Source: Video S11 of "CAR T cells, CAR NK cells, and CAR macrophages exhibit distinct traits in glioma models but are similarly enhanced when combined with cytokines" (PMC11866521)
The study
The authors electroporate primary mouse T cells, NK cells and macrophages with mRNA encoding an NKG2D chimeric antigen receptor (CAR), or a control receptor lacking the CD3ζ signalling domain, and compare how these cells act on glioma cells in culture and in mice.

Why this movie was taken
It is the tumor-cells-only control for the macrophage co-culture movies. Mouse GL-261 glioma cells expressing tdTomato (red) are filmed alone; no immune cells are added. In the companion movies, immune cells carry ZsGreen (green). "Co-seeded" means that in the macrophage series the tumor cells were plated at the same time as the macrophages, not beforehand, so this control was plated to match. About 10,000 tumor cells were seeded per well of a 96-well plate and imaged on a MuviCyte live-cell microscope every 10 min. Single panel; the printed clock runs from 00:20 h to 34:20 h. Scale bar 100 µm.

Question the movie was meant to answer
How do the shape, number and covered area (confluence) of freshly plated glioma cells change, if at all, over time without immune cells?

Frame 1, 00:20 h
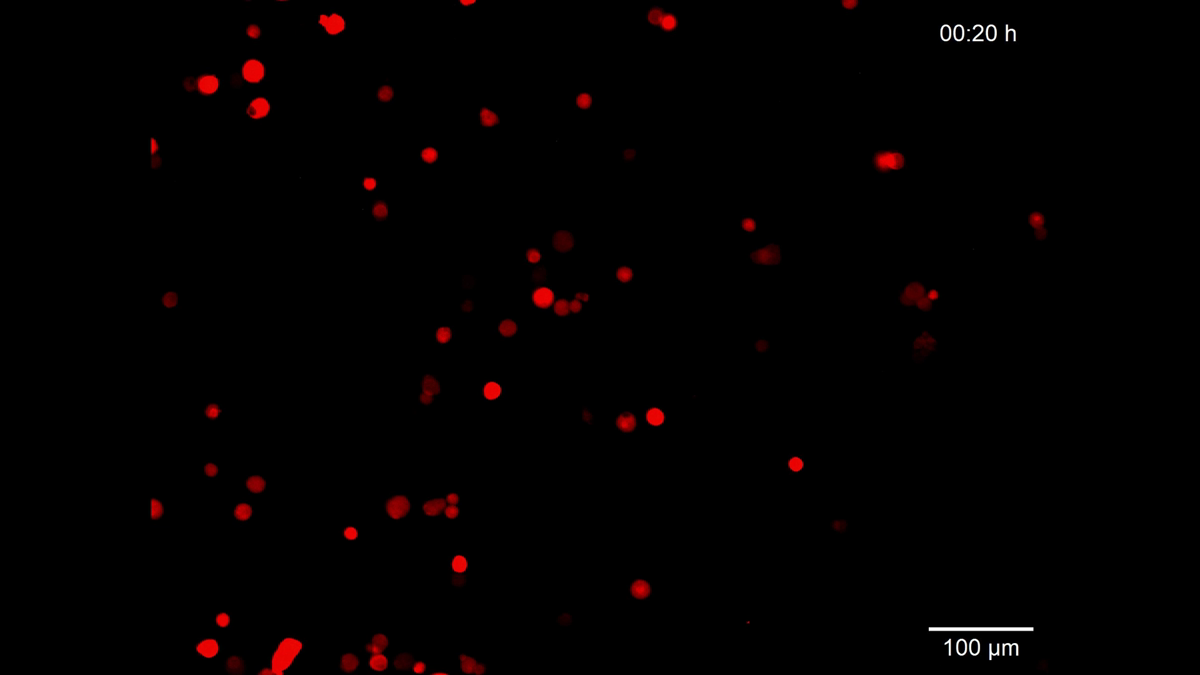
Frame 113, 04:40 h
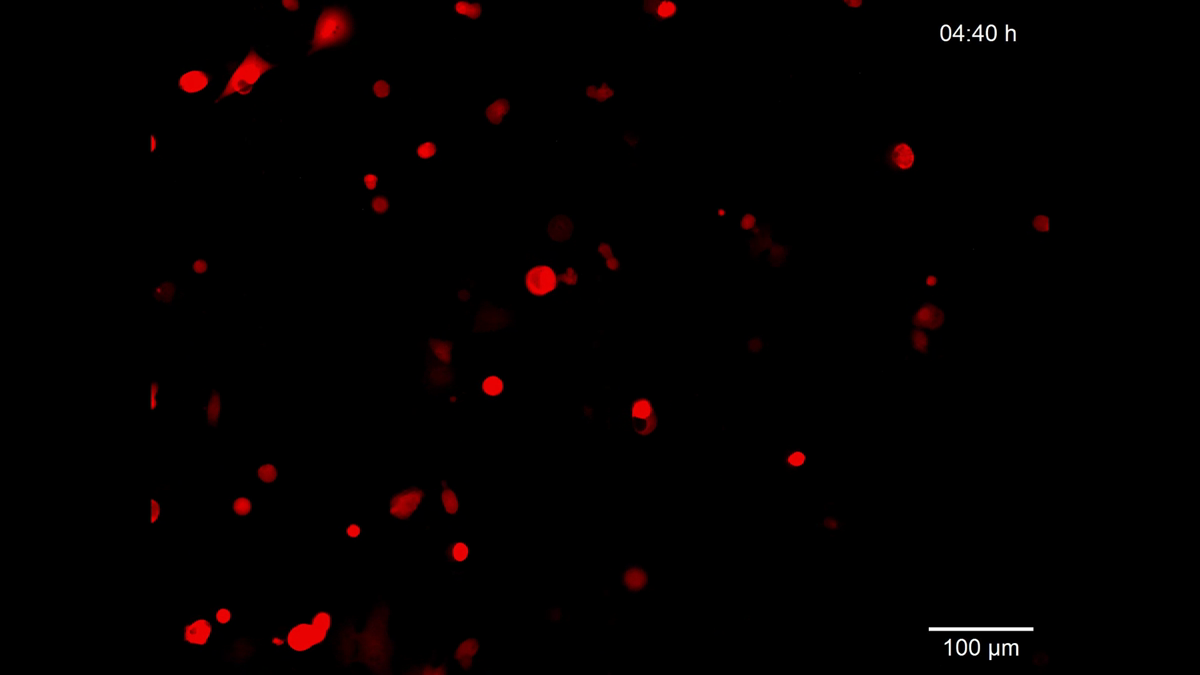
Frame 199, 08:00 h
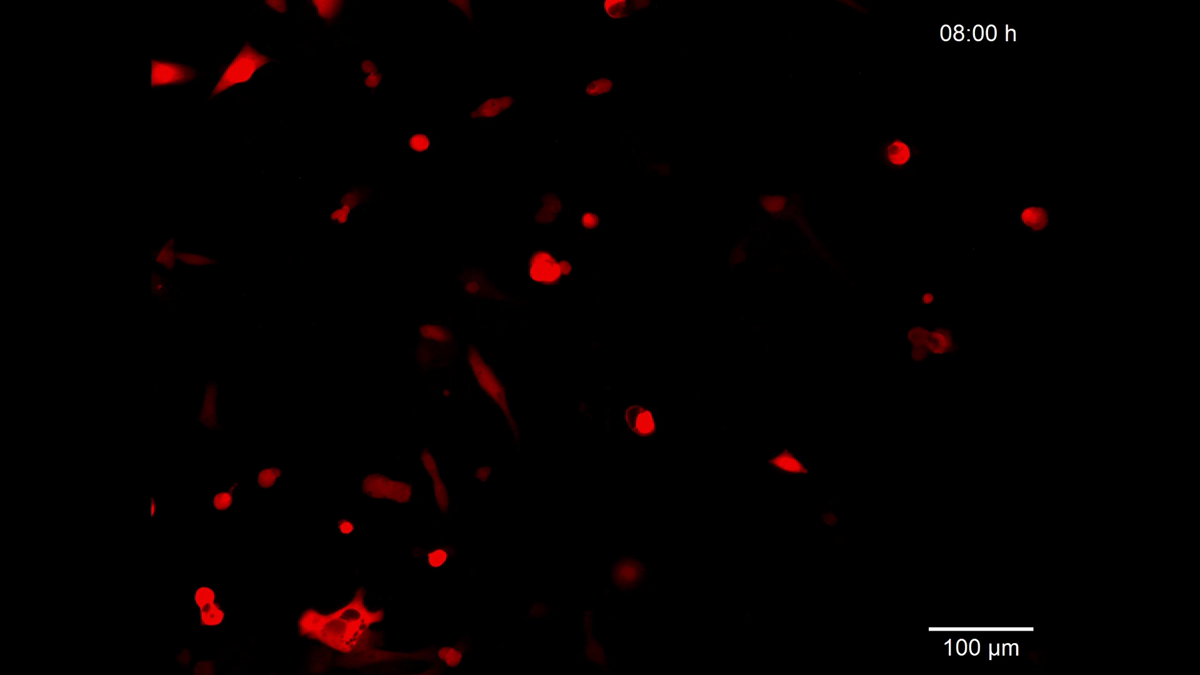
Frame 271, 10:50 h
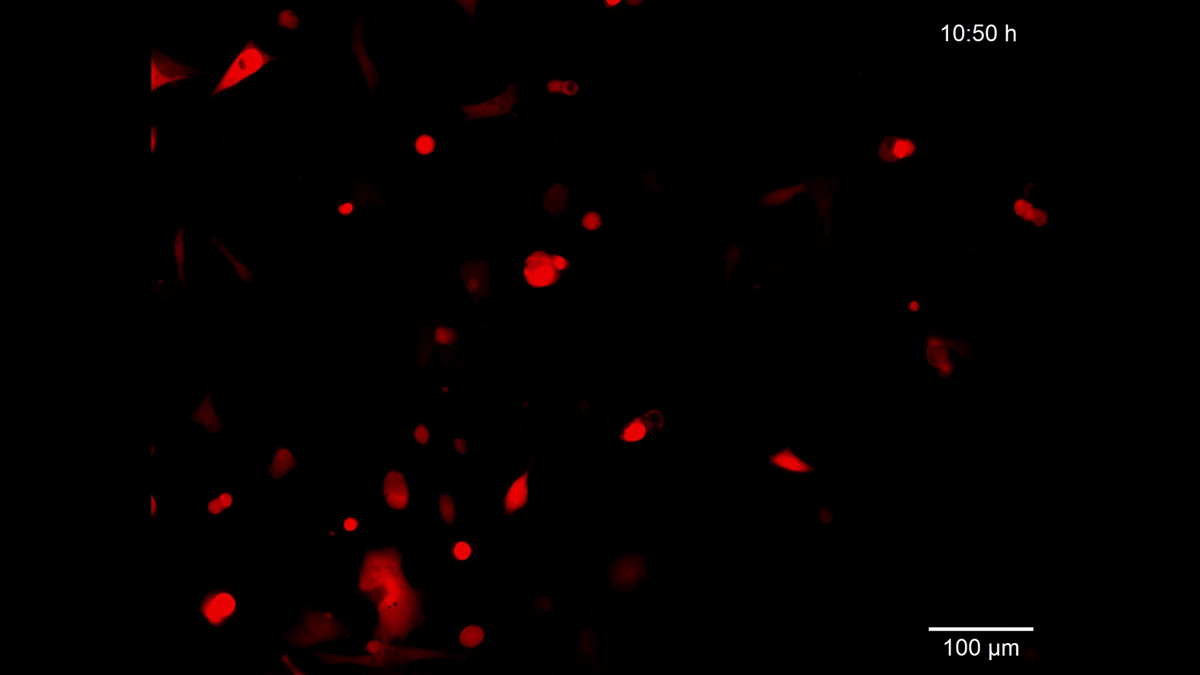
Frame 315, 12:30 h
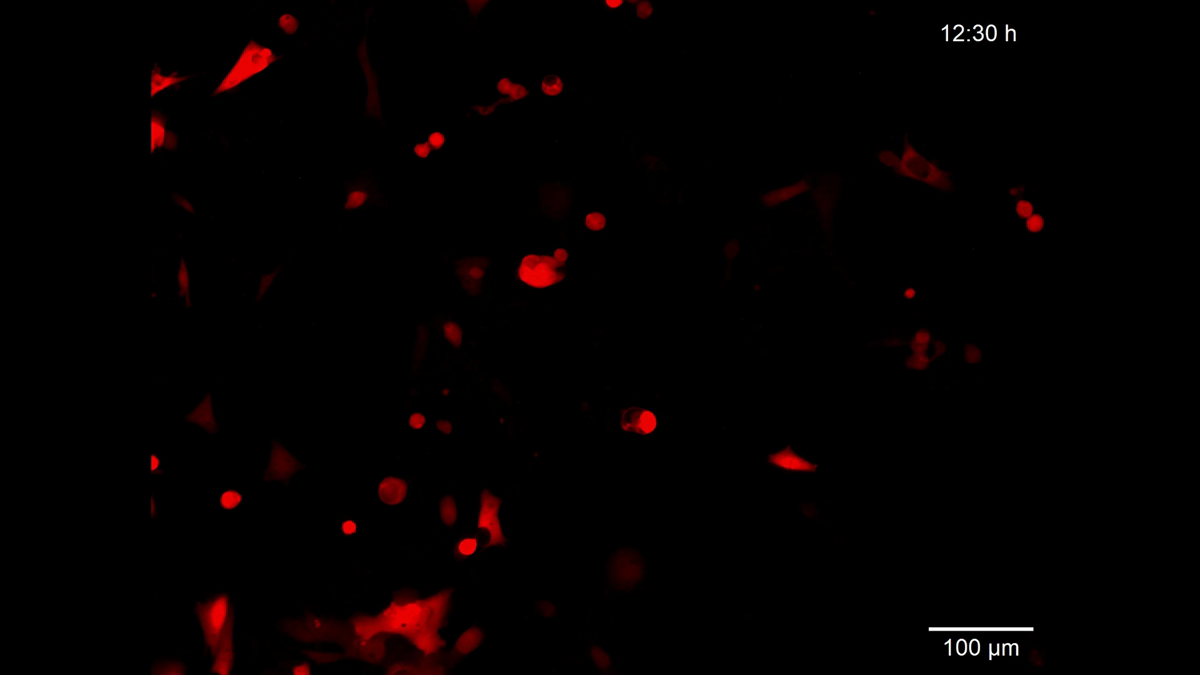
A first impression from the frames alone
The giant-vacuole ring cell may have begun as two cells that joined at 01:10–02:10 h, then nested and perhaps released a body 24 h later. The notes treat the ring cell as arising around 12–18 h. In the sheets the same place holds a disc and an oval neighbour at 00:20 h, touching at 01:10 h and one larger body by 02:10 h. Nested arcs appear inside it near 05:00 h, it looks two-lobed at 09:00 h, it is a disc with a concentric inner ring at 12:30–13:20 h, and it is a thin shell around a large dark space by 18:50–19:30 h. Around 26:30–27:20 h a compact bright sphere appears on or beside a dim shell. Known cell-in-cell processes such as entosis favour poorly attached cells and leave a large vacuole around the inner cell, which may die or escape. Linking these stages as one history is inference; stacked cells plus a swelling vacuole is the main alternative.

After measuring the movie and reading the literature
Ring-shaped glioma cell: early partner apparently left
Two freshly plated glioma cells clung together for about ten hours, but one appears to have left before the other became a hollow-looking ring, so the early pairing probably does not explain the ring, although this is one event in a single-colour movie.

What cannot be tested comes first. The movie has one colour and no depth, nuclei or membranes, so enclosure, fusion and vacuole cannot be proved, and everything below concerns one object.

Freshly plated tumour cells are round, weakly attached and bump into each other. The first reader proposed that two joined at 01:10-02:10, one nested in the other, and that the pair became the hollow ring and perhaps released a body a day later.

The joining is real. A disc (48.9k grey units) and an oval (29.4k) come to share one outline, and their joint signal, 77-80k, equals their sum. The object can be followed every ten minutes to 17:20.

The nesting history is not supported. At 08:00-09:10 the bodies lie side by side and slide over each other. At 11:50 a dim body hangs off the disc; ten minutes later it is gone. The signal falls from 95k to 66k and stays at 62-71k in clear frames for five hours. At 11:50 the disc alone already carries 63k. The concentric ring follows. Two results weaken this: 51 of 3,091 tracked windows show a similar fall (three are this event), and the departing body measures 19k, less than the oval's 29k. That the oval floated away is inference.

The large dark space starts differently. At 17:30-18:10 a third cell, an elongated neighbour, reaches the ring and the signal rises from 66k to 122-131k. The core then dims from 78 to 20-57 inside a bright crescent. A vacuole is the simpler reading; late enclosure or fusion is not excluded. Contact with a spindle from 18:20 makes later signal less certain.

The bright sphere emerges at 25:50 without raising the total, sits on a neck at 26:20-26:40, and swings threefold in brightness. It looks like a lobe; no free body is seen. Its contact with a bright upper cell is unresolved.

In S9 one round tumour cell grew from 390 to 1,244 pixels into a giant ring with no tumour partner seen, although its red signal also rose 2.5-fold. Hole-bearing objects were detected in all five movies, but by a detector that caught the focal ring in only 4 of 13 control time points. One S8 cell shows a crescent around an inner body, so true cell-in-cell events may occur.

The paper uses this movie only for confluence. Entosis with a large vacuole and exit in 4 of 13 followed cells is known in adherent carcinoma lines. I reject the proposed origin at about 80% confidence.

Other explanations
(a) Entosis of the early pair at 01:10-02:10 with nesting to 26 h. For: one outline, arcs near 05:00, smooth outline 09:30-11:40. Against: side-by-side bodies at 08:00-09:10 and loss of signal before the ring. 0.07.
(b) Transient nest of the early pair ended by release at 11:50. For: smooth single outline at 10:40-11:40, then a body emerging. Against: stacking looks the same, and the pair was mobile at 09:10. 0.15; it would not explain the later ring.
(c) The 11:50 body was a bleb or fragment and both cells remained. For: 19k is less than the oval's 29k, and drops also occur in other cells. Against: total stays down for five hours and the disc part alone equals it. 0.12.
(d) Late cell-in-cell: third cell takes in the disc at 17:30-18:10. For: signal doubles, crescent around a round body. Against: an intact disc (core about 90) should still glow, but the core is 20-57. 0.2.
(e) Fusion of disc and third cell. For: total roughly additive. Against: not separable from contact here. 0.1.
(f) Focus or display artefact at 11:50. Against: neighbours stay sharp and steady. 0.03.
(g) Sphere is an escaped inner cell. For: rounded and bright; after contact the upper cell's segmented signal is 190-214k against 158-160k before, overlap uncertain. Against: neck, unchanged total, swinging brightness. 0.15.
Rivals concern different stages and need not sum to one.

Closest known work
PMC5624876 (passages opened), nearest: entosis in adherent A431 and MCF7 at 1.5-2% of cells; inner cell in a large vacuole, crescent nucleus, 4 of 13 followed inner cells exited. Same: round body, crescent shell, large space. Differs: enclosure verified in human epithelial lines; here enclosure is not shown and the early partner appears to leave before the ring. Nothing firmly new is left beyond one unlabelled anecdote in GL-261.
PMC5505699 (passages opened): Cdc42 loss and mitotic rounding drive entosis in adherent epithelial cells. Same: rounded, weakly attached cells. Differs: no mitosis shown here.
PMC9632905 (search result only): engulfment by senescent tumour cells. PMC3118192 and PMC6335761 (search results only): drug-induced methuosis in glioblastoma cells; these cells had no such drug.
Two searches for entosis in GL-261 or glioma found no direct report.

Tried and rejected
A check failed on a missing frame and was redone as; a check gave no output and was redone, lighter, as a check. Radial profiles could not separate nest from vacuole, since other round cells at 02:00 also had dim centres; tracking jumped to another cell from 16:40, so those rows were dropped. A check mixed in clock and scale-bar objects; replaced by a check. Sphere ROI sums were unstable. The split of upper cell and shell is approximate, and rows from 30:00 locked onto another cell. Both ring detectors have low sensitivity for the focal ring.

